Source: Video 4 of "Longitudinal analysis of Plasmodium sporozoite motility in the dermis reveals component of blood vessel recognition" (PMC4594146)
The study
The authors inject Plasmodium berghei sporozoites, the malaria stage delivered by mosquitoes, into the ear skin of anaesthetised mice and film them by spinning-disk intravital microscopy, comparing control parasites with surface-protein mutants.

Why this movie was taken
It compares control sporozoites (labelled WT, green) with TRAP-VAL sporozoites (magenta here, 'far red' in the caption), which carry mutations in the putative rhomboid-cleavage site of the adhesive protein TRAP. Both lines express mCherry, so the colours are assigned for display. It is a single panel made by overlaying two independently acquired videos: the two populations were not in the same tissue, and their positions relative to each other mean nothing. Each acquisition began 10 min after intradermal injection. Frames are z-projections of 3-5 slices spanning 30-50 µm. The printed clock (min:s) runs from 00:00 to 03:39 over 121 frames, about 1.8 s apart. There is no scale bar; the methods give a field of about 500 x 500 µm. The text mentions no vessel label for this movie.

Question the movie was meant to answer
How does the motility of TRAP-VAL sporozoites in the skin compare with that of control sporozoites?

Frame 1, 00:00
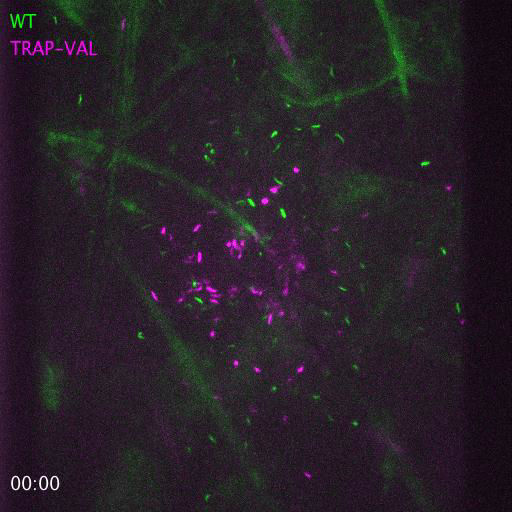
Plasmodium sporozoites, the crescent-shaped stage a mosquito deposits in skin, must glide through the dermis to reach a blood vessel and travel on to the liver. In other work, gliding depends on TRAP, an adhesin that spans the parasite membrane. Its outer part grips the substrate, while its tail couples to an actin-myosin motor that drives it rearward, pushing the parasite forward. A rhomboid protease then cuts TRAP within the membrane, which is thought to release the grip. TRAP-VAL parasites carry mutations at that putative cut site. In other work they fail to shed TRAP normally and glide slowly and jerkily on glass (PMC3406075), so the experiment asks how they fare in real tissue.

About ten minutes after injection, control sporozoites are already spread across most of the field as single, slender, often curved cells. TRAP-VAL sporozoites are mostly crowded into a central group with a few outliers, many looking like short rods or compact spots, which could be cells seen end-on or curled. The crowding suggests poor dispersal from the injection site, but the two injections may have spread differently, and one frame cannot show who is moving. The broad, unlabelled bands, nearly all of them in the control recording, are probably autofluorescent hairs or dermal fibres, a fixed reference for judging the controls' motion.

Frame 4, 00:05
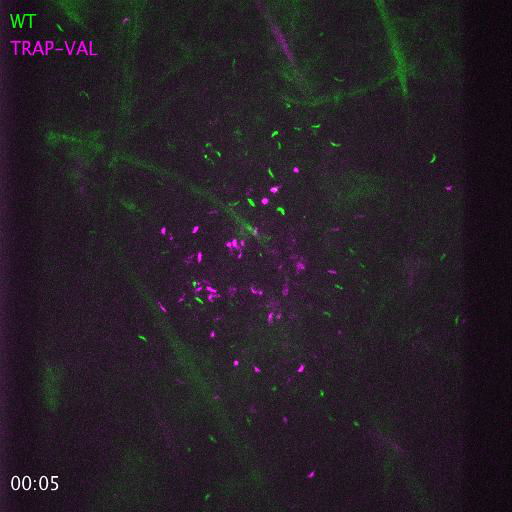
Control sporozoites are actively gliding, while most TRAP-VAL sporozoites hold their places. Within about five seconds, around ten controls advance by roughly a body length while the fibres stay put, so tissue drift cannot explain it. With a field of about 500 µm, that is roughly 2 µm/s, within the 1-3 µm/s reported for sporozoites in other work (PMC8033530). One control near the upper edge of the group bends and swings to a new heading as it goes, which fits a curved, flexible cell being steered by the matrix. Many other controls, including several bright ones, barely shift, so only part of the population travels at any moment.

In the TRAP-VAL group, the compact spots and most rods keep position and orientation, as expected if uncleaved TRAP leaves adhesions engaged, though damaged or dead cells would look the same. However, one mutant at the edge of the cluster glides about 14 µm, as fast as the controls, and an outlier pivots. The mutation therefore does not abolish the motor; it probably makes productive movement rarer.

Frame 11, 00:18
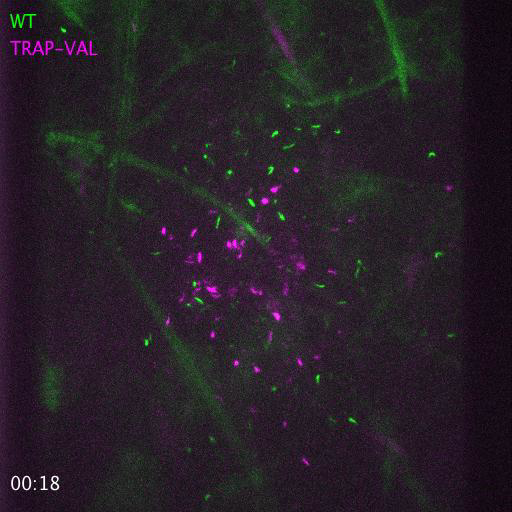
Control sporozoites keep gliding while repeatedly steering, and most TRAP-VAL sporozoites stay anchored, though more mutants are moving than the first seconds suggested. One control passes the central fibre and leaves on its other side while turning from flat to nearly upright, covering about 25 µm in 13 s (2 µm/s). Others curl or rotate almost in place, so even intact gliding is uneven, probably because the cell is probing for gaps in the matrix.

The mutant at the cluster's edge advances another 15 µm, then turns upright and nearly stalls. Another beside the central clump creeps about 12 µm, brightening and then fading, probably as it changes depth. A third pulls away from a neighbour in the lower cluster by about 20 µm, and a low outlier shifts about 14 µm while turning. The central clumps scarcely change. These movers average 1-1.6 µm/s, so the defect looks partial. Slow adhesion release would fit the stall, but a physical obstacle would too, and controls also pause.

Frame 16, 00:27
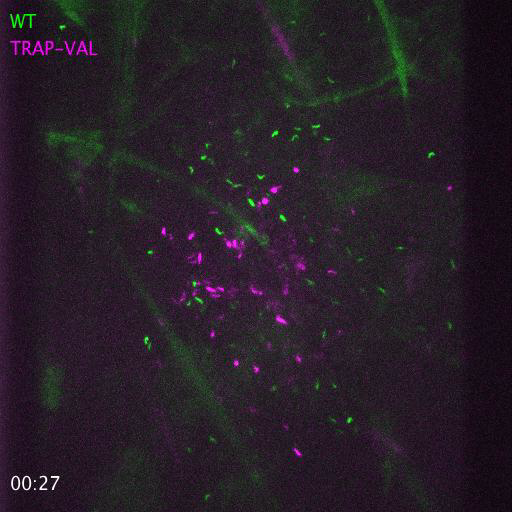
Control sporozoites continue to move through the dermis in bursts, each steering its own course, while TRAP-VAL sporozoites that move mostly slow, turn or fade before getting far. One control on the far side of the field covers roughly 18 µm in 9 s (about 2 µm/s). Near the central fibre others bend sharply or pivot, and two come to lie almost end to end, perhaps using the same gap in the matrix. Several bright controls barely move, so immobility alone does not mark the mutant.

The low TRAP-VAL outlier advances about 12 µm but slows towards the end. Another, at the lower side of the cluster, swings from upright to oblique while edging forward about 5 µm, and a third slides partly out of the lower clump. These fit a working motor held back by slow adhesion release, though obstacles could do the same. The mutant that nearly stalled at the cluster's edge now dims as it shifts slightly, so it may be moving in depth, which a projection would hide. Most of the clump remains fixed.

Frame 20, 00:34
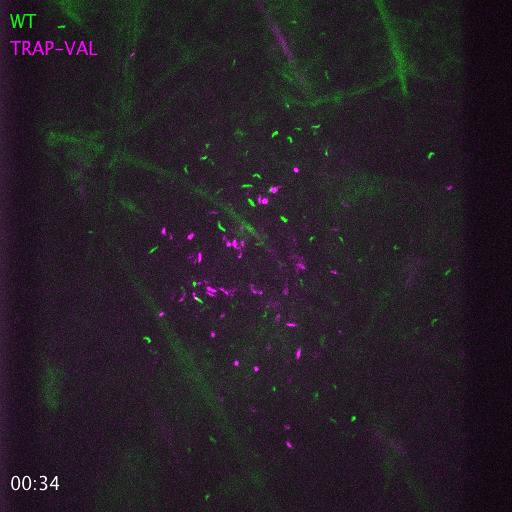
Control sporozoites keep alternating between gliding and reorienting, while the few motile TRAP-VAL cells resume movement, so the slowing I noted in them was at least partly a pause rather than a permanent arrest. A control at the far side of the field covers about 16 µm in 7 s. Another by the central fibre curls into a tight U and reopens facing a new direction with almost no net travel, probably because one end stays attached while the rest of the flexible cell swings.

The low TRAP-VAL outlier advances another 11 µm, and the mutant at the lower side of the cluster flattens its course and moves about 10 µm. Both reach about 1.5 µm/s, so these cells can let go and re-grip almost as fast as controls, perhaps with other adhesins or the residual cleavage by another protease proposed for this mutant (PMC3406075) helping. A mutant at the cluster's edge brightens, probably the one that dimmed, returning towards focus. The compact spots still do not move.

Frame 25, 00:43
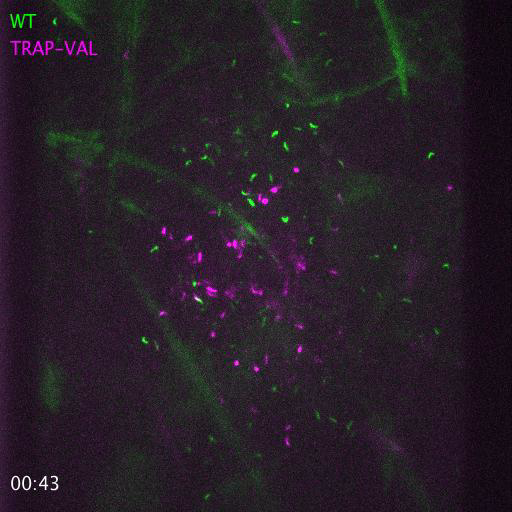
Control sporozoites are still the main explorers, moving across the tissue and apparently in depth. One above and beyond the central fibre covers about 18 µm in 9 s (2 µm/s). Another straightens, heads up toward the fibre and dims as it reaches it, probably slipping to a different depth. Others appear or vanish faintly on the far side. Elsewhere controls turn with little travel, including one at the upper edge of the field that swings from flat to upright.

The motile TRAP-VAL cells mostly fall back from their last burst. The low outlier turns upright and advances only about 3 µm; the one at the lower side of the cluster tilts, dims and covers roughly 8 µm, while a fainter one below it drifts about 11 µm. A mutant at the lower clump shortens and fades, perhaps tipping out of plane. This stop-start pattern suggests that mutants can reach near-control speed but sustain it poorly, as slow adhesion release might predict, although controls also pause. Most clumped cells and compact spots remain fixed.

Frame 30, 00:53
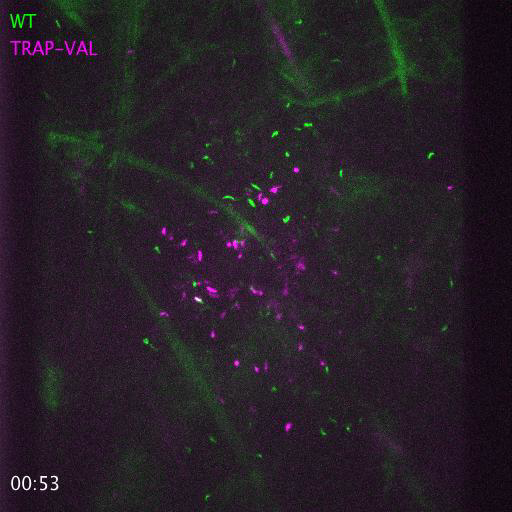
Control sporozoites keep threading past dermal obstacles, while motile TRAP-VAL cells again move in short runs. A control lying against the central fibre travels about 15 µm across its edge and brightens into a sharp arc on the other side. This is probably the cell that dimmed there earlier, which would support passage at a different depth rather than arrest. On the far side another control covers about 18 µm in 10 s, and a low one about 16 µm. Nearby controls pivot or fade instead, so their progress remains uneven.

The low TRAP-VAL outlier surges roughly 10 µm in about 4 s, a control-like speed, then slows sharply as it reaches a fainter mutant, and the two are no longer distinguishable. Slow adhesion release could explain the halt, but so could the neighbour or a shared obstacle. A mutant on the near edge of the cluster creeps about 7 µm, and others tilt in place. Most clumped cells and compact spots stay fixed, so the main contrast is still how few mutants travel, rather than their top speed.

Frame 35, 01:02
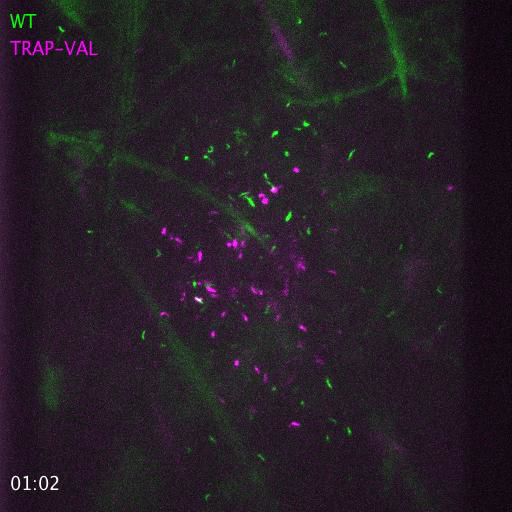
Control sporozoites keep pushing through the dermis, and a few TRAP-VAL cells again free themselves for short runs. One control on the far side of the field covers about 20 µm in 9 s (2 µm/s). Another near the base of the group straightens and advances about 13 µm, while a bright one nearer the centre only rotates.

In the mutant group, a cell slides about 14 µm out of the crowd (1.5 µm/s), brightening as it probably enters focus, and a fainter one below drifts about 11 µm. Where the low outlier met its neighbour, a single compact spot flattens and shifts about 7 µm, so the halt was probably another pause, although either of the two mutants could be the one moving. Release after a delay fits slow but not absent disengagement of uncleaved TRAP, though it does not prove it. Most compact spots remain fixed, perhaps immotile or dead; because they hold their places, they also show that the mutants' tissue is not drifting.

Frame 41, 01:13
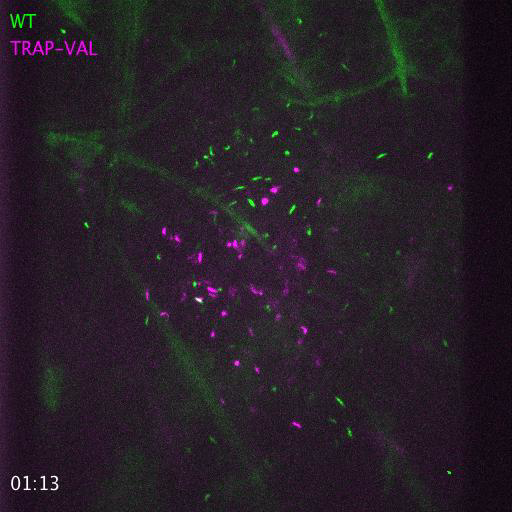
Control sporozoites are still covering ground by curved gliding, whereas TRAP-VAL cells add a few slower runs around a largely fixed population. On the far side of the field, one control climbs, crests and descends along an arc, travelling about 30 µm in 11 s (nearly 3 µm/s). The smooth curve probably reflects its crescent shape, with the tissue not forcing a sharper turn. A lower control advances about 20 µm, while beside the central fibre crowded controls separate and realign around one that stays put, so contact does not trap them for long.

The mutant that slid out of the crowd continues for another 15 µm at an almost unbroken 1.4 µm/s, so at least this cell sustains its glide. Another, at the group's upper edge, brightens as it shifts roughly 8 µm (0.7 µm/s). A third comes into view at the cluster's outer edge, probably from another depth. The spot at the low outlier's place only tilts. Delayed adhesion release could explain the slower creep but fits the unbroken run less well, and the many motionless cells could instead be damaged.

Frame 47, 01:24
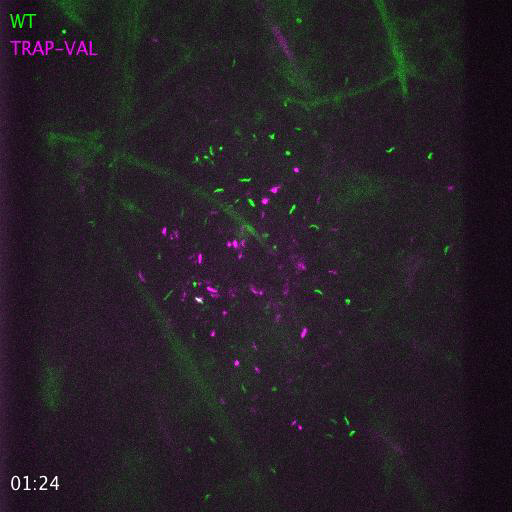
Control sporozoites continue to glide in directed bursts. Above the central fibre two of them advance in the same direction, one behind the other, by roughly 19 and 12 µm in 11 s, perhaps along a shared gap in the matrix. A lower control covers about 20 µm while its neighbour mostly pivots, and other controls brighten or disappear, probably as they change depth.

One TRAP-VAL cell at the outer edge of the cluster makes the most sustained mutant run of this interval, gliding away from the group for about 19 µm (1.7 µm/s) with no clear stop. This weakens my suggestion that mutants cannot sustain near-control speed; the defect may vary between cells, perhaps with residual TRAP cleavage. A curved mutant nearby turns and fades. The low outlier resolves into two close spots with almost no net travel: either an arched cell with its middle out of focus, or it and the neighbour it met. Most clumped mutants stay fixed.

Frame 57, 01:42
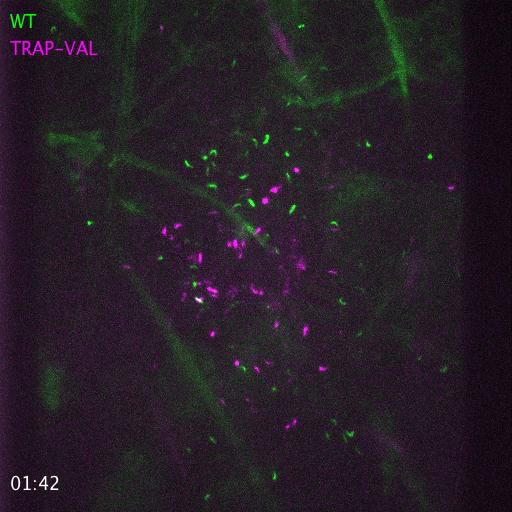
Control sporozoites continue to pair fast glides with tight turns, while several TRAP-VAL cells now creep steadily at about half that speed. One control beyond the central group covers roughly 25 µm in 12 s (2 µm/s), then arches into a hairpin and starts back, its flexible body reversing course within its own length. Another advances about 19 µm, mostly in one short burst. Other controls curl or stay put.

Two mutants in the upper cluster each drift about 16 µm in 18 s (0.9 µm/s), one brightening, probably as it nears focus. The mutant that left the lower crowd earlier covers about 21 µm (1.2 µm/s), still travelling after more than 45 s. The edge mutant that ran earlier continues outward but slows to about 1 µm/s and dims. Gradual creeping fits adhesions that release slowly while the motor keeps pulling, though local tissue could also set the pace. The low outlier's two spots merge and reopen at the opposite slant, which could be one arched cell pivoting or the two mutants that met there rotating past each other. The compact mutants have not moved in 100 s, so they may be dead or damaged rather than merely over-adherent.

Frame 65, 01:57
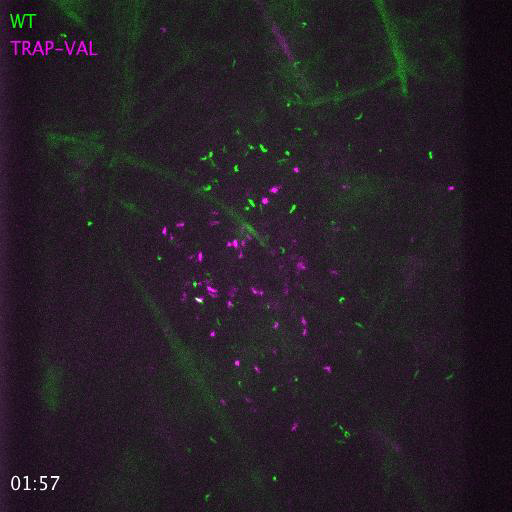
Control sporozoites split between turning on the spot and gliding in this interval, while the moving TRAP-VAL cells creep or pivot. One control above the central fibre curls into an arch, then stands upright with under 10 µm of net travel. Another at the fibre fades and returns almost in place, probably after tipping in depth. Others advance about 10-20 µm in 15 s, and two bright ones stay put. Beyond the central group, the control that made the hairpin fades where it is, probably changing depth, while a second control comes down from the upper fibre along an arc of about 20 µm (1.7 µm/s).

The mutant drifting outward covers about 13 µm (0.9 µm/s), one near the group's lower edge only about 5 µm, and the long-travelling mutant from the lower crowd turns back and covers about 12 µm. Of the low outlier's two spots, one fades and a single tilted rod remains, as expected if one of two mutants left the focal plane. At the lower side of the cluster, a rod lengthens into two linked ends spanning more than a body length, probably one cell sliding out along a stationary neighbour. Bending without progress could reflect a contact that has not been released, though controls pivot similarly. The compact mutants remain fixed.

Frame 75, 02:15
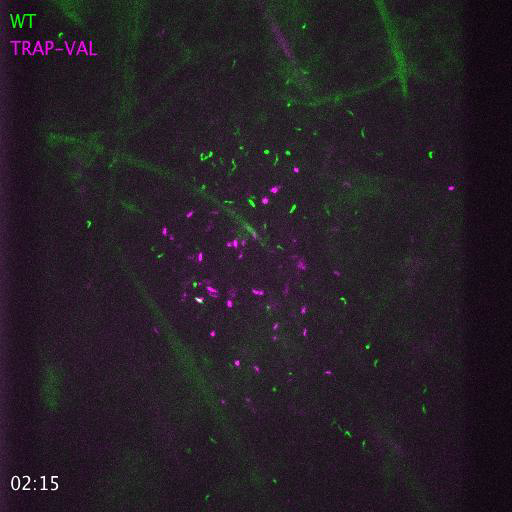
Control sporozoites return to longer glides, while TRAP-VAL cells add slow runs without breaking up the fixed crowd. One control on the far side of the field glides about 40 µm in 18 s (over 2 µm/s), and another drops roughly 20 µm in the first 5 s (nearly 4 µm/s), then probably halts as a compact spot. Beside the central fibre, a control peels away from a bright, stationary neighbour, so close contact does not hold it.

Three mutants each shift about 13-15 µm in 18 s (0.7-0.8 µm/s). One of them leaves the stationary neighbour it was lying against until the two are about 20 µm apart. Another, the mutant that turned back, comes to rest about 12 µm from a fixed mutant in the lower cluster. The third, at the cluster's upper edge, turns oblique and brightens as it goes. Steady, slow travel fits a motor pulling against adhesions that release late, though the tissue could also limit it. The low outlier fades, probably by changing depth, and a mutant newly appears alone outside the cluster. Most compact mutants remain fixed.

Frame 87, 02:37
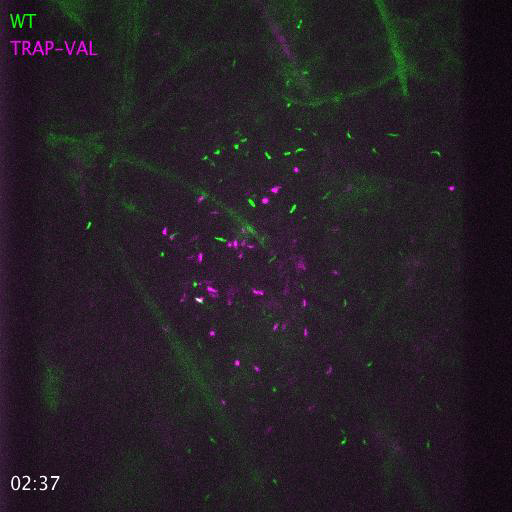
Control sporozoites combine longer glides with reorientation, while motile TRAP-VAL cells make a few runs beside a mostly fixed crowd. One control crosses the central fibre, dims on the way, then brightens and curves beyond it. It covers about 45 µm along its path in 22 s (2 µm/s), probably passing over or under the fibre. Above, a compact control opens into a rod with little travel, so a spot can be a live cell, curled or end-on. Two bright controls near the fibre stay put throughout, although one of them had shifted and turned in the first minute.

The fastest mutant run starts below the cluster, close to where the low outlier faded: a cell, probably the same one back in focus, glides about 22 µm in 16 s (1.4 µm/s). At the cluster's upper edge, a mutant hesitates for several seconds, then advances about 18 µm at roughly 1 µm/s, as late adhesion release followed by motor-driven pulling might produce. In the lower cluster, the mutant that had stopped beside a fixed one swings past it to the other side, so it is a live second cell. A bright compact mutant nearby fades in place, probably changing depth or tilting, so not every compact mutant need be dead. Most others stay fixed.

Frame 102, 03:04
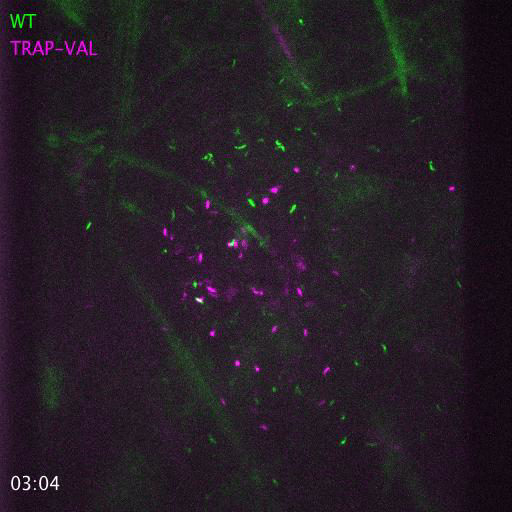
Control sporozoites still alternate pauses with fast glides, while the moving TRAP-VAL cells creep outward more slowly and the crowd holds. One control above the central fibre turns upright and barely advances for about 10 s, then accelerates, covering about 10 µm in 4 s (2.5 µm/s) towards the upper fibre. Another dims after a run of roughly 17 µm, and two nearby controls converge until they touch. The control at the far side of the field mostly curls into a hook.

The mutant that had swung past its fixed neighbour in the lower cluster glides off obliquely, faintly and probably out of the focal plane, for about 32 µm (1.2 µm/s), leaving the neighbour where it was. A faint mutant outside the cluster brightens as it glides away for about 20 µm (0.8 µm/s), nearly stopping at the end, and another in the lower cluster creeps about 12 µm at only 0.5 µm/s. The slow, continuous travel fits a working motor dragging on late-releasing contacts, though local tissue could also set the pace. The low mutant that ran earlier now only bends and turns almost in place. Most compact mutants remain fixed, but so do the two bright controls.

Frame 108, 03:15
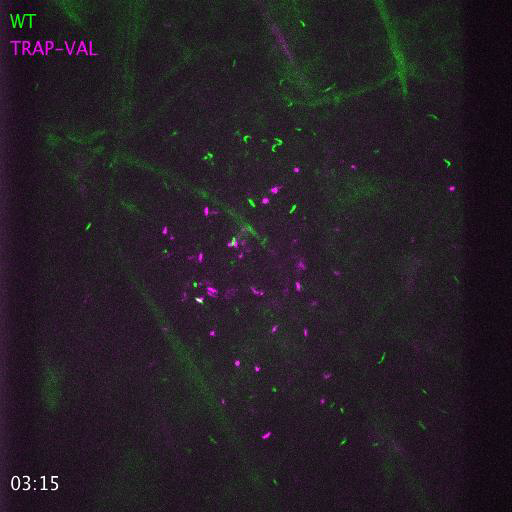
Control sporozoites pair fast glides with tight bends in this interval, while the few moving TRAP-VAL cells inch forward. One control beside the upper fibre advances about 24 µm in 11 s (2.2 µm/s). Another climbs roughly 30 µm towards the central fibre (nearly 3 µm/s), with a fainter control alongside, and both fade as they near it, probably slipping to a different depth. The far-side control opens its hook, moves about 16 µm and bends again. The pair that had just met each arch against the other without separating, and a neighbour swings upright and curls over with little net gain. Such bending fits flexible cells reorienting around an attached end or a local obstacle.

One rod-shaped mutant in the upper cluster slides along its own axis by about 7 µm, steadily, at only 0.6 µm/s. A low mutant brightens as it shifts about 9 µm, mostly early, then stalls. The steady creep, without evident pauses, looks more like continuous drag from late-releasing contacts than repeated sticking, though dense matrix could also slow it. Most compact mutants and the two bright controls remain fixed.

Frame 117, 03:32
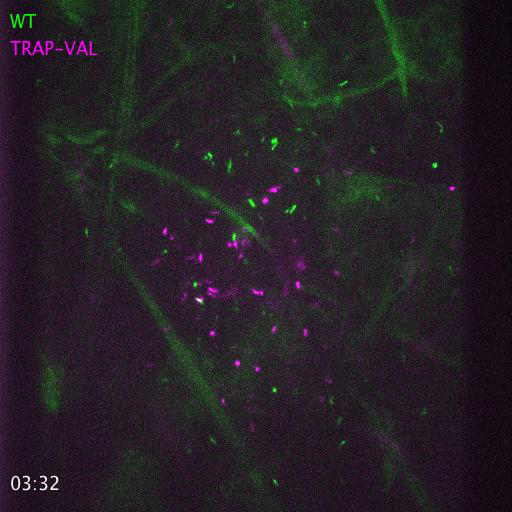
Control sporozoites keep switching between reorienting and gliding, while a few TRAP-VAL cells creep and most stay fixed. One control above the central fibre stays arched almost in place for about 6 s, then straightens and covers roughly 25 µm in 11 s (2.3 µm/s). The touching pair folds into a compact cluster without separating, and the far-side control shifts about 12 µm before balling into a bright spot, probably curled or end-on. The control beside the upper fibre, at 2.2 µm/s earlier, now manages only about 15 µm in 17 s, so slow creeping is not unique to mutants and local matrix probably contributes.

The low TRAP-VAL cell that stalled moves again, about 16 µm at 1 µm/s, and fades, probably changing depth. An upright mutant in the upper cluster creeps about 7 µm, nearly stops, then tips flat. Late adhesion release fits this stop-start travel, but no longer distinguishes it from a control's pauses. The clearer difference remains how few mutants travel.

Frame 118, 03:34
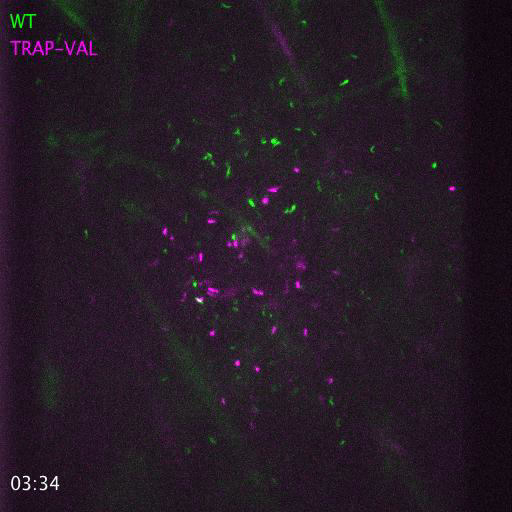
Control sporozoites prove to be spread through more than one depth of the dermis, rather than having moved much in these 2 s. Nearly all the control recording's fibres dim together while faint controls sharpen or appear around and above the central group, and a few others, including a compact low one, vanish. The mutant recording is unaffected, so this is almost certainly a focal or tissue shift in the control acquisition, and the new cells are not arrivals. Because many controls sharpen as the fibres fade, they probably lie at a different depth from them, which weakens my earlier readings of controls gliding along fibres or being blocked by them.

The touching control pair stays together, one cell perhaps swinging sideways, and the two bright controls remain fixed. TRAP-VAL cells scarcely move: one rod in the upper cluster slides about 2 µm, and a low outlier brightens nearly in place. The interval is too short to tell slow creeping from a pause.

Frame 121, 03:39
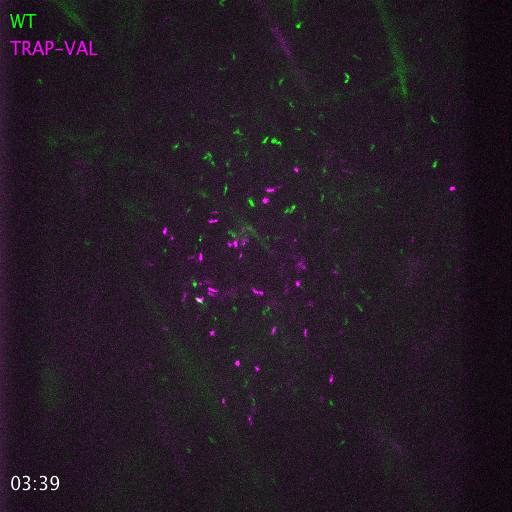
Control sporozoites end the recording still mixing fast glides with turning on the spot, while only a few TRAP-VAL cells creep. One control above the central fibre straightens and advances about 17 µm in 5 s (3 µm/s or slightly more), with no visible pause. The control near the upper fibre instead bends from a straight rod into an arc almost in place, and the far-side spot opens into a rod, confirming that a compact control can be a live, reorienting cell. The fibres stay equally dim, so the focal shift is over, and controls that fade or appear now are probably changing depth themselves.

A TRAP-VAL rod in the upper cluster slides about 4 µm (0.8 µm/s). A low mutant brightens as it shifts about 6 µm, and the low outlier's spot opens into an upright rod, so a compact mutant can be alive too. Overall, TRAP-VAL cells retain a working motor but travel less often and usually more slowly. Delayed adhesion release would explain this, but the movie does not show cleavage, and separate tissues or injection damage could contribute.

